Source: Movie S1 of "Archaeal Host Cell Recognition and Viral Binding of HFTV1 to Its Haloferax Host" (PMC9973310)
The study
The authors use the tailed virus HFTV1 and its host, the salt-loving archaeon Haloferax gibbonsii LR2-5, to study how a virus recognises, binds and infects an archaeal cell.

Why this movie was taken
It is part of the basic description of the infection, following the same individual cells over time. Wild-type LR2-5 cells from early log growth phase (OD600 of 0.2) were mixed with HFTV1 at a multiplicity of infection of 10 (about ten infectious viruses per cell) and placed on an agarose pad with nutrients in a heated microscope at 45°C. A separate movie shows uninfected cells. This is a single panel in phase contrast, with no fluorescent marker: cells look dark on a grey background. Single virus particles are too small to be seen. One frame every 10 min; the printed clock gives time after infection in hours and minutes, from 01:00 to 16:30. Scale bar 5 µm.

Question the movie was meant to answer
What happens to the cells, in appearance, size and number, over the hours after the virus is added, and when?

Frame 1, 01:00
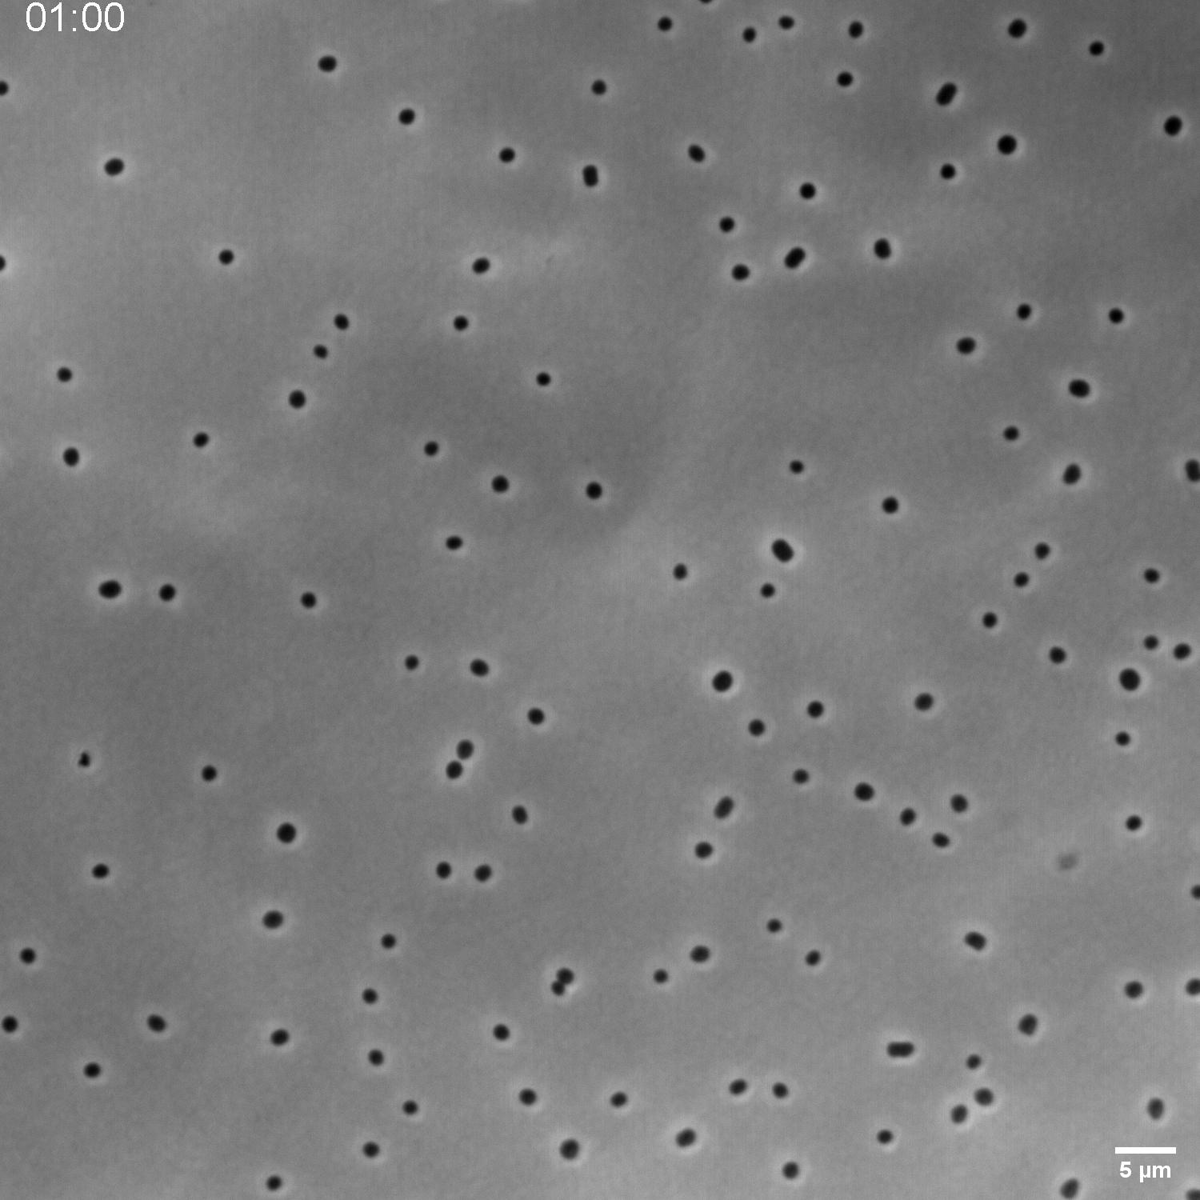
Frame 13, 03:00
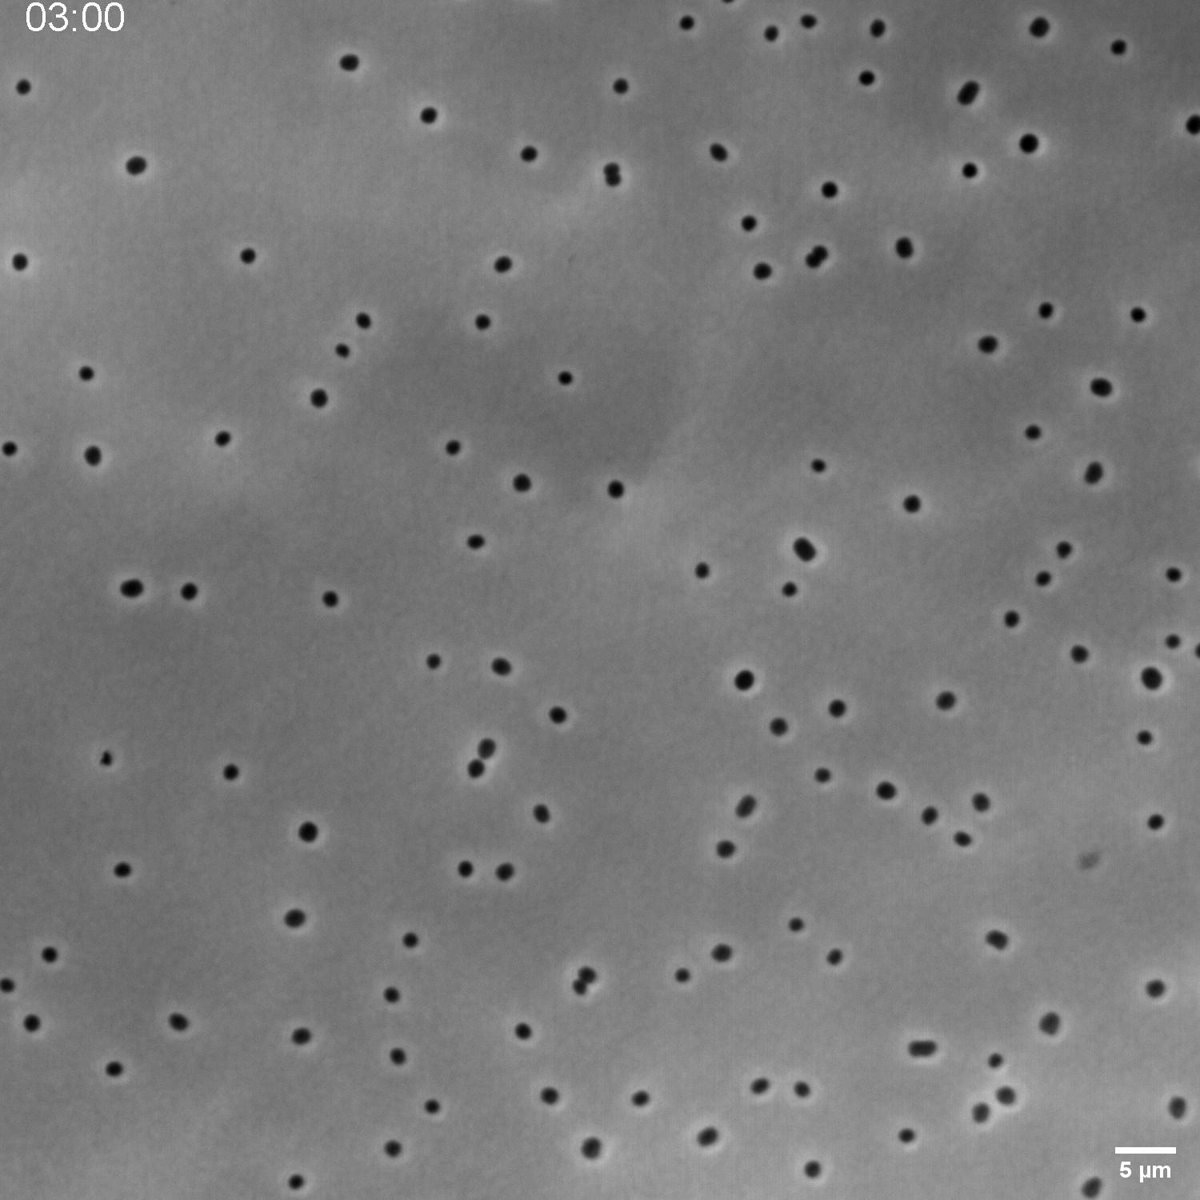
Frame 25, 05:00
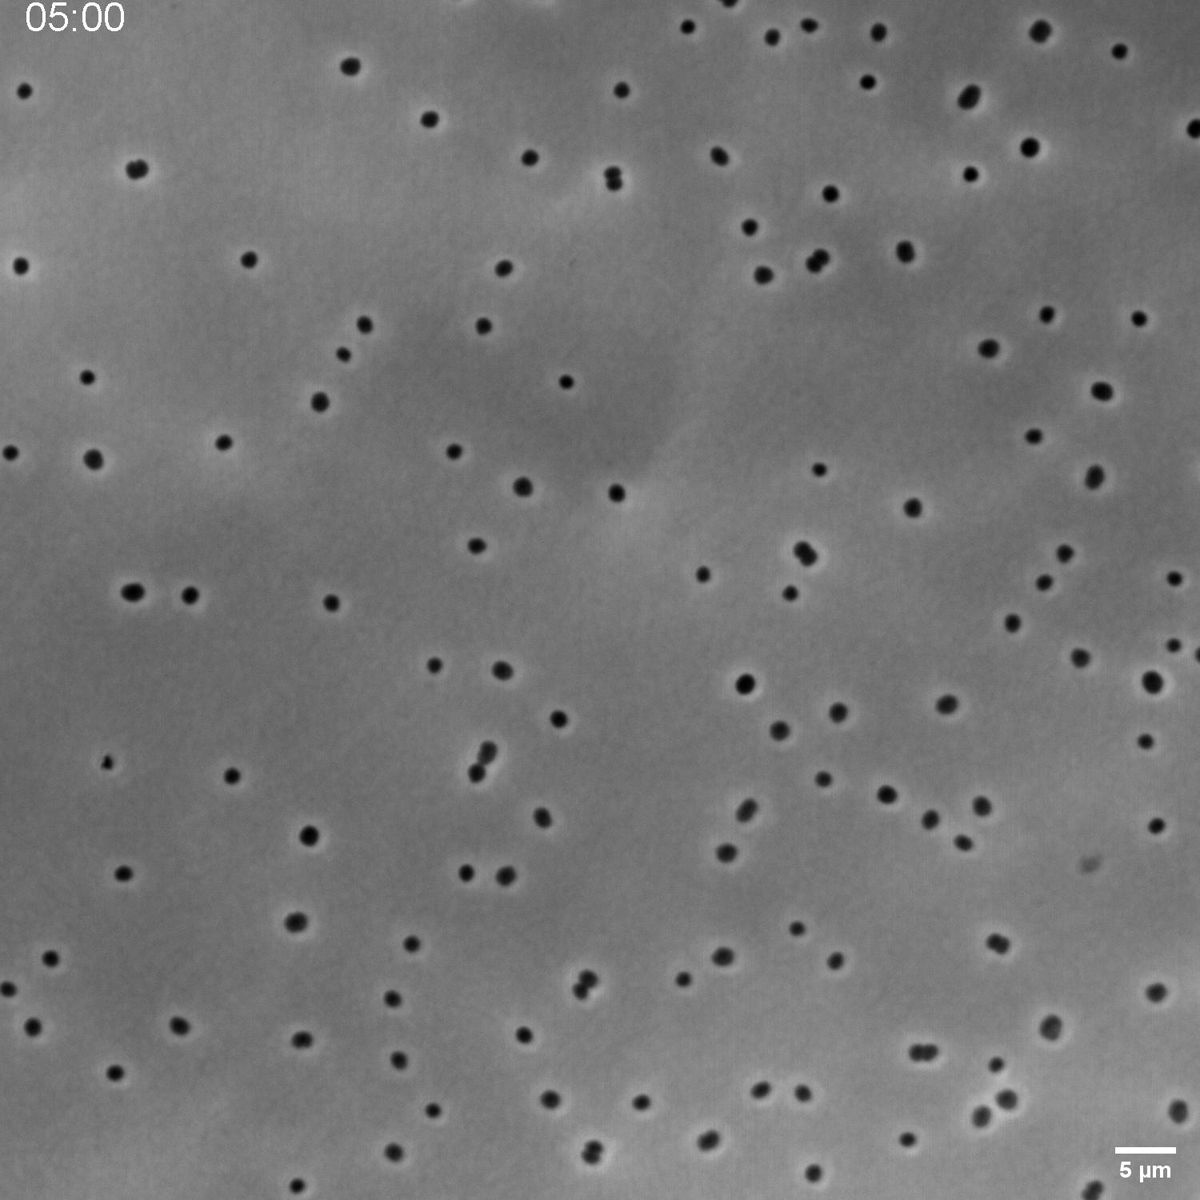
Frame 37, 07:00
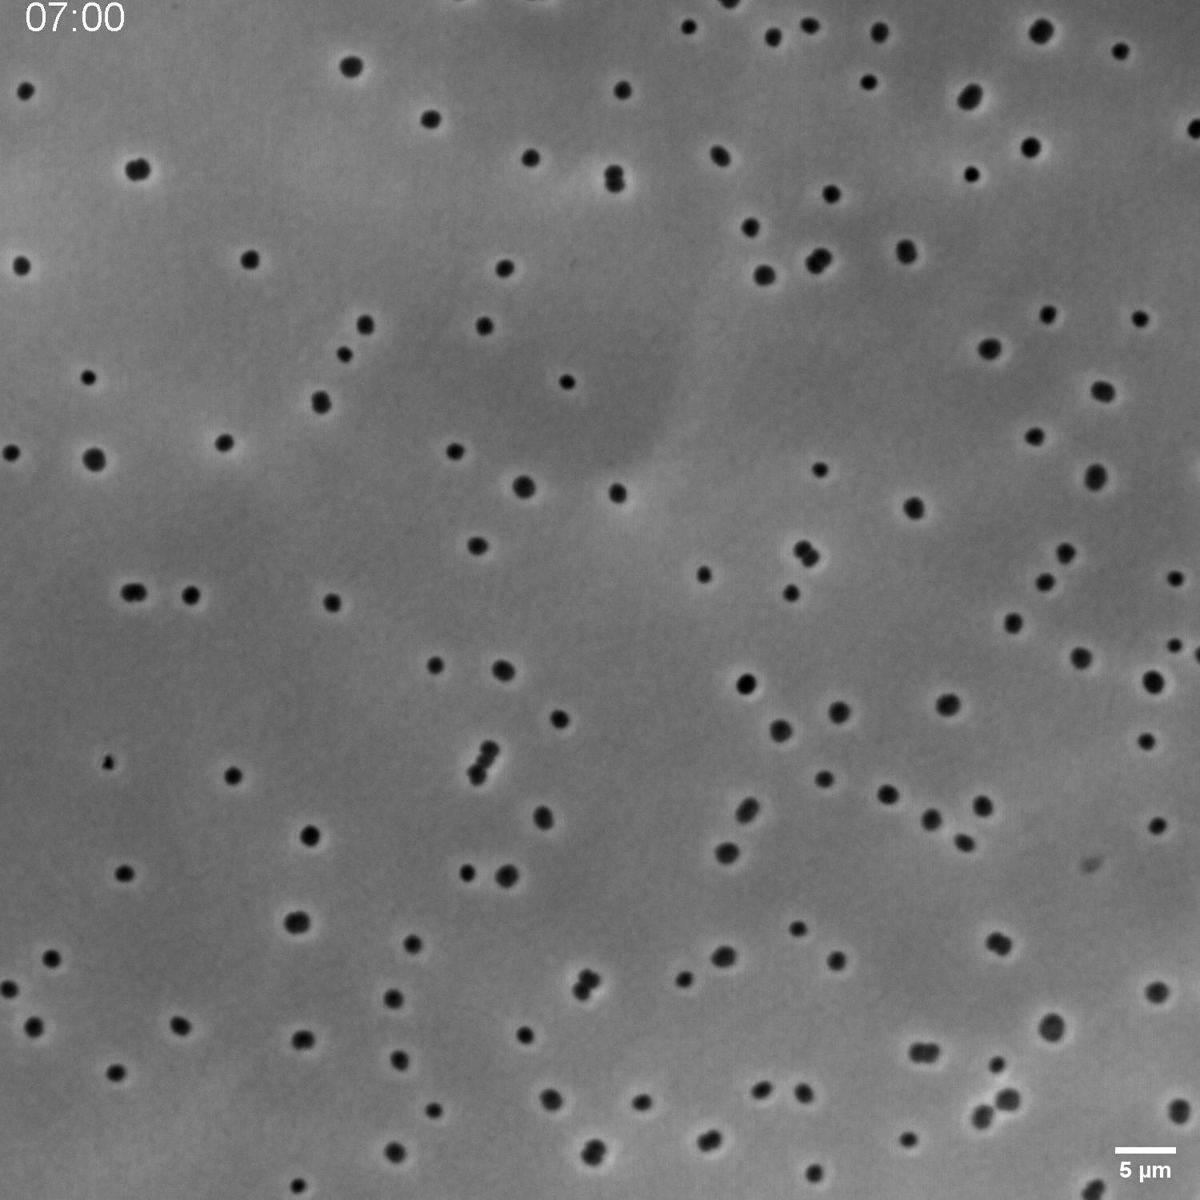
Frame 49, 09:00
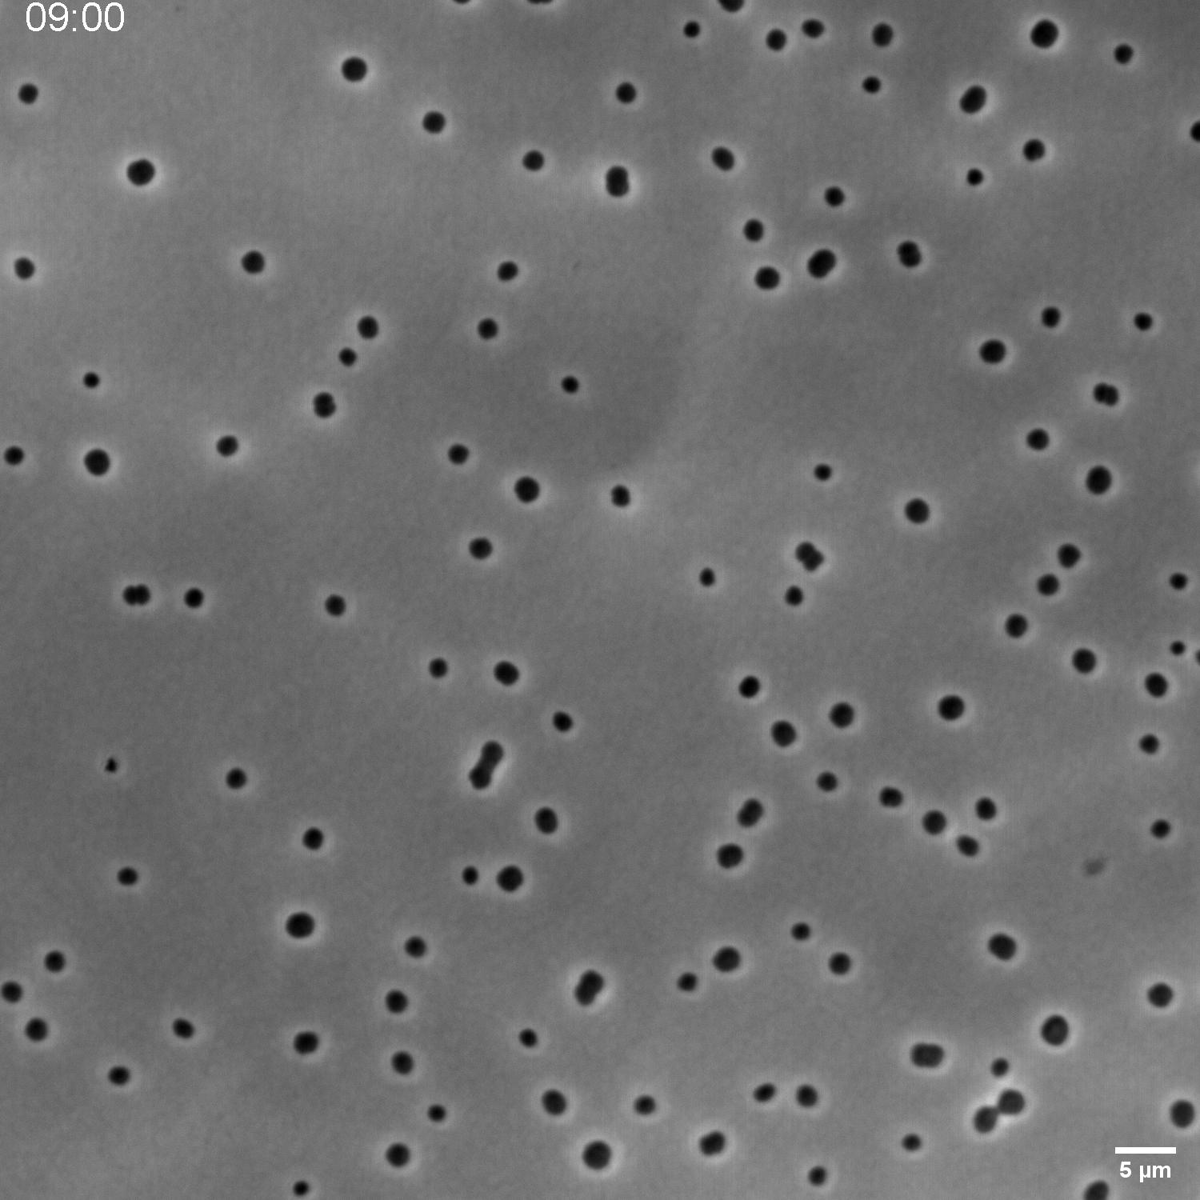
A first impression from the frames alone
Optical density at the start seems to predict fate: the darkest, biggest cells grow least, notch late or slowly, stay smooth or empty, and rarely bleb. At 01:00 a small set of cells stands out as larger and blacker than the rest. By 09:00 to 11:00 most of them look no larger, and some look smaller or greyer, while initially ordinary cells have overtaken them. Several show waists late (the row cell around 09:20 to 11:10, the right-edge cell around 10:10 to 11:30, the far-left cell around 09:00) that later fill in. Most carry no outgrowth at 16:30, and the first ghost comes from this class. The notes linked slow growth to staying smooth, but not to a state already present at 01:00. In phase contrast, darkness reports thickness and dry mass, so these may be thick, late-cycle or differently adapted cells. They may adsorb fewer viruses, carry a slower infection, or flatten or lose mass over time. This suggests that host state before infection sets the route (bleb, stay smooth or empty). The class was picked by eye and needs blind scoring.

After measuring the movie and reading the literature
Darker virus-treated archaea tend to swell later
In one movie of a salt-loving archaeon after a virus was added, 33 of 106 tracked cells swelled late and almost none of them had surface blebs at the end; these cells tended to be slightly darker in the first hour of filming, but not bigger, and why they were late is untested.

What cannot be tested comes first: the cause. Filming starts one hour after virus addition, virions are invisible, focus was not varied, and there is one infected movie. Everything below is association within that field.

The cells form two timing groups. Area from 01:00 to 11:00 rises either about 2.6-fold or about 1.6-fold, and outgrowths at 16:30, scored from shuffled images, occur in 71 of 73 fast cells and 2 of 34 slow ones. By 05:00 growth already separates blebbing from non-blebbing cells with AUC 0.92.

The first reader proposed that slow cells are the biggest and darkest at the start. Size fails overall. The named cells are genuine, and 7 of the 12 very largest are slow, but this is post hoc, and equally large cells grow and bleb. Darkness holds modestly. About 80% of it is field position, so the eye was largely reading tilt or illumination. The remainder still tracks fate: 24 of 27 of the palest cells bleb, 10 of 27 of the darkest, similarly in every half of the field. Against it: prediction on held-out cells is weak (AUC 0.64); dark cells also have sharper edges, and correcting for edge width weakens the link; a stricter, over-controlled correction removes it; darkness does not rank lag within the slow group or bleb onset among blebbing cells. Focal height remains a real rival.

"Stays smooth" is often, not always, "not yet". Nineteen of 29 slow smooth cells later accelerate, as a group, to the fast cells' rate, and 16 of 29 end below the size at which nine in ten blebbing cells with detected onset began. But 13 reached that size still smooth, and 10 never accelerated. In selected strips slow cells notch and fill in hours later; automatic waist timing did not confirm this. The three ghosts share no class.

In the uninfected movie none of 15 trackable singles stalled and dark ones did not lag, but the preparation differs, so a need for virus is not shown.

The paper reports enlargement, absent division and bursting at 11.5-13 h, and pools areas; I found neither the classes nor darkness. The nearest work opened predicts delayed E. coli regrowth from single phase images; phages waiting in resting hosts are also known. What remains is a modest archaeal case of a known kind, needing focus stacks, labelled virus, frames before infection and a second field.

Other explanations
1. Focal height or pad contact. For: position sets about 80% of raw darkness; residual darkness goes with narrower edges (rho -0.47); edge width alone predicts blebbing (AUC 0.71); the gradient-corrected test abolishes the effect. Against: darkness corrected for edge width still predicts growth (rho -0.30, p=0.002). Part or all of the darkness link: 0.35. It would not by itself explain the two growth classes.

2. Segmentation bias. For: fold uses the same images as darkness. Against: bleb scores are independent of it and darkness predicts them; no size effect; the control shows no negative relation. 0.05.

3. Virus dose or missed infection. For: virions are invisible and the real dose on this pad is unknown; paper nominal MOI 10. Against missed: slow cells do not form colonies as control cells do. Slow cells could also be harder hit: controls reach about 1.54x at 05:00, all infected cells a median 1.20x. 0.3.

4. Different fates rather than delay. For: 13/29 smooth cells reached the lower bleb size without blebbing and 10/29 never accelerated. Against: 19/29 accelerate and 16/29 are below that size. For some cells, 0.4.

5. The very largest cells as a special class. For: 7/12, p=0.051, post hoc. Against: no overall size effect; big fast cells exist. 0.2.

6. Ordinary lag variation unrelated to the virus. Against: 0/15 control singles stall and spread is wider in infected cells (Levene p=0.034, compared at different clock times). For: a different preparation. 0.3; compatible with the main explanation.

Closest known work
Nearest: PMC8858994 (opened at passages). E. coli regrow after starvation immediately, late or never, and a network predicts the class from single phase-contrast images. Same: delayed and non-growing classes predictable from a first image. Differs: bacterium, no virus, cue is bright foci, smaller cells are delayed. Left as new: an association between first-hour darkness and later swelling and blebbing in one virus-treated archaeal field.
PMC10761892 (opened at passages) and PMC5014867 (opened at passages): phages in dormant or stationary hosts wait until the host recovers. Same: host state sets infection timing. Differs: bacteria, bulk cultures, no prior optical marker.
PMC12542753 (opened at passages): HFTV1 transcriptome and reduced motility; no single-cell growth fate in passages read.
PMC7921747 (opened at passages): LR2-5 mixes rods and plates at OD600 0.2-0.6; possible source of variation, not tied to infection.
PMC11323501 (not opened; abstract opening only): models of cell-level lysis-time variation.
PMC9973310 (source, opened at passages).

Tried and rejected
Area, eccentricity and integrated darkness as predictors: no effect; halo weak. Big-and-dark joint class: 5/10 bleb against 68/97, p=0.28; growth p=0.10. Local clustering of slow cells: none, p=0.40. Waist timing by outline solidity: no difference, p=0.48; only 29 cells, some minima after 14 h, so insensitive. Bleb onset against darkness in blebbing cells: rho 0.15, p=0.27. Darkness against lag within slow cells: rho -0.15, p=0.40. Arrested against delayed slow cells in darkness: p=0.07. Gradient-corrected darkness: no effect, over-controlled. Automatic onset found 59/72 eye-scored blebs and 0/31 smooth cells. A check gave no output and was replaced by a check.

